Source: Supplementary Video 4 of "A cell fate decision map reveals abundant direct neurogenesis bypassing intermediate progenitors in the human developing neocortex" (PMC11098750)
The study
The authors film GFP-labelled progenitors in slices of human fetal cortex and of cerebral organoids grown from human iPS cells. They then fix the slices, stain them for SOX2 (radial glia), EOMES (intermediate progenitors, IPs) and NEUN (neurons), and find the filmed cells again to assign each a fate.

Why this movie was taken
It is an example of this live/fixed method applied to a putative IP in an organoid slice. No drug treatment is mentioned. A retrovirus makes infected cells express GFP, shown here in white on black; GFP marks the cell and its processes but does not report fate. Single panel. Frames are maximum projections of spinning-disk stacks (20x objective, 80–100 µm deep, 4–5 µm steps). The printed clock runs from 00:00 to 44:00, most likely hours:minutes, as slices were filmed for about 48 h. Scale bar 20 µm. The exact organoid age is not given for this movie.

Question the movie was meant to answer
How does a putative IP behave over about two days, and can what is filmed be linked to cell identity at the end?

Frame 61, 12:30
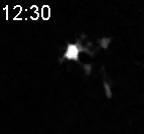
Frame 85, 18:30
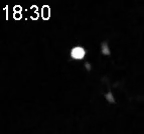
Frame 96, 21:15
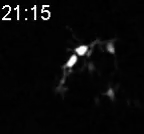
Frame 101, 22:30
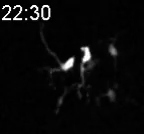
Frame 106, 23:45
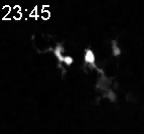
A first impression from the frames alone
One daughter re-grows branches into the territory its parent vacated at mitosis. Seen: before rounding the parent's branches are concentrated on the side facing the dim neighbours (16:00, 17:15). All are lost by 18:30. After division the daughter on that side sprouts a ragged protrusion in nearly the same place by 20:00 and a branch toward the upper dim neighbour by 21:15, while her sister grows a long process into the opposite, previously almost empty side. Inference: adhesions, thin retraction fibres below detection, or a local external cue may preserve spatial memory through mitosis, and the two daughters inherit it unequally. This could be an early asymmetry between cells of similar size.

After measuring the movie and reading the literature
Daughter cells first sprout along the parent's axis
In one filmed division a human progenitor cell pulled in its branches, and both daughters first sprouted outward along roughly the line the parent had used; for the daughter in question this is no closer to the old branches than growth away from her sister would give, so an unequally inherited territory is not shown.

The limits first. This is one division of one putative intermediate progenitor. Tests over many divisions, or with a membrane label, cannot be run here, and the control that keeps the division axis fixed came out against the claim for the daughter it names, in the frames it names.

What is seen. The progenitor's branches become concentrated on its upper-right side before division: 64% of branch signal in frames 72-79, 87% in frames 80-84. Within one 15-minute frame they vanish (3569 to 199), and the cell is a ball until 19:15. Two cells are visible at 19:30 and both sprout by 19:45. The upper-right daughter makes a ragged protrusion, then a branch to the upper dim neighbour; her sister grows a long process to the lower left. The first reader saw these events correctly.

Is the old territory re-used? Against freely rotated controls, yes and briefly: the combined pattern in frames 93-96 is the best of 24 rotations, falling to rank 10 by frames 97-101. But both daughters overlap the old arbor, and the parent had a tip at its lower-left pole. Against controls that keep the division axis, the upper-right daughter's early overlap ranks only 2-6 of 14. Two measurements go the other way: her sister ranks 1-2 early, and she herself ranks 1 in frames 97-101. In those same frames she sends her longest process down-left past her sister, so no territory is held.

Best reading. The daughters lie on a 34-38 degree axis, near the parent's last arbor direction of 13-35 degrees. Growth away from the sister along that axis explains most of the overlap (inference, about 55%). Guidance by unseen fibres is untested: no residue was found, yet in Video 3 a radial glial process also drops to background at rounding and returns on the same path, so a process lost from view may not be fully retracted.

Fate. Fig. 2d shows this very cell, with 2 of 2 daughters scored as neurons. An early asymmetry leading to different fates has no support.

Context. The source paper shows the cell but, in the passages read, treats process inheritance only in radial glia. The nearest paper, PMC2951355, describes retraction, rounding and division across the old axis in cultured human progenitors; PMC5290330 reports regrowth often at a new position. What remains new is a short-lived, measured overlap in one organoid cell, which I score low.

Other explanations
1. Thin fibres or adhesions left behind guide regrowth (about 17%). FOR: overlap above free rotation, LL early and UR late above axis-kept controls; in Video 3 a bRG process reads 42.3 before rounding, 5.8-9.1 during it (local off-path level about 5-18) and 35.8 on the same path 30 min after division is visible, so an undetected process can reappear in place. AGAINST: UR early ranks 2-6/14; no residue in the IP, old-branch mask 2.68 in frames 85-88 vs 2.84 +/- 0.20 rotated, while the same mask reads 15.7 vs 11.3 before rounding. Cytoplasmic GFP cannot exclude fine fibres; a membrane label is needed and absent.
2. Persistent external cue on the right (about 15%). FOR: UR branches before and after, one reaching the upper dim neighbour. AGAINST: LL daughter also overlaps; UR daughter then turns down-left. No label for any cue.
3. Chance or projection (about 11%). FOR: one division, and the result depends on the parental window.
4. Unequal inheritance as an early fate asymmetry (about 2%). AGAINST: 2 of 2 daughters scored as neurons in Fig. 2d; both overlap the old arbor; territories cross.

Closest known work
Nearest: PMC2951355 (opened by keyword): cultured human neural progenitors retract all processes, round, divide across the former long axis and give two like daughters; in some asymmetric divisions processes become undetectable as cytoplasmic GFP leaves and the signal soon returns. Same sequence; differs in having no arbor overlap measured and not being an organoid IP.
PMC7614879 (opened by keyword): retraction fibres carry shape memory and daughters respread in the mother's footprint; 2D and spheroid epithelial culture.
PMC5290330 (opened by keyword): human neuroepithelial daughters regrow processes, often at a position distinct from the parent's; speaks against general positional memory.
PMC4931277 (opened by keyword): progenitor shape biases zebrafish V2 fate despite rounding; not branch regrowth.
PMC7619237 (opened by keyword): protrusive cells that keep shape in mitosis divide unequally; here the cell rounds.
PMC3173449 (opened by keyword): second neurite forms opposite the first.
PMC7521479 (abstract only): spindle follows the interphase axis despite rounding.
Left as new: only the measured, brief arbor overlap in one human organoid IP.

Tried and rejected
Fixed-centre angular profile: discarded because the offset parental soma leaked in as false lower-left signal. First overlap test included soma halo; redone with all pre-mitotic soma pixels excluded at three thresholds, then with axis-keeping controls. Search for residual fibres in frames 85-88: none. Lag test: parent-to-daughter similarity 0.51 at 3 h (7 pairs) vs the parent's own 0.40, but 0.16 vs 0.48 at 6 h; pairs are not independent. Video 6: segmentation merged cells after division. Cannot be run here: the same test over many IP divisions, a membrane label, or any perturbation of adhesion or of neighbours.

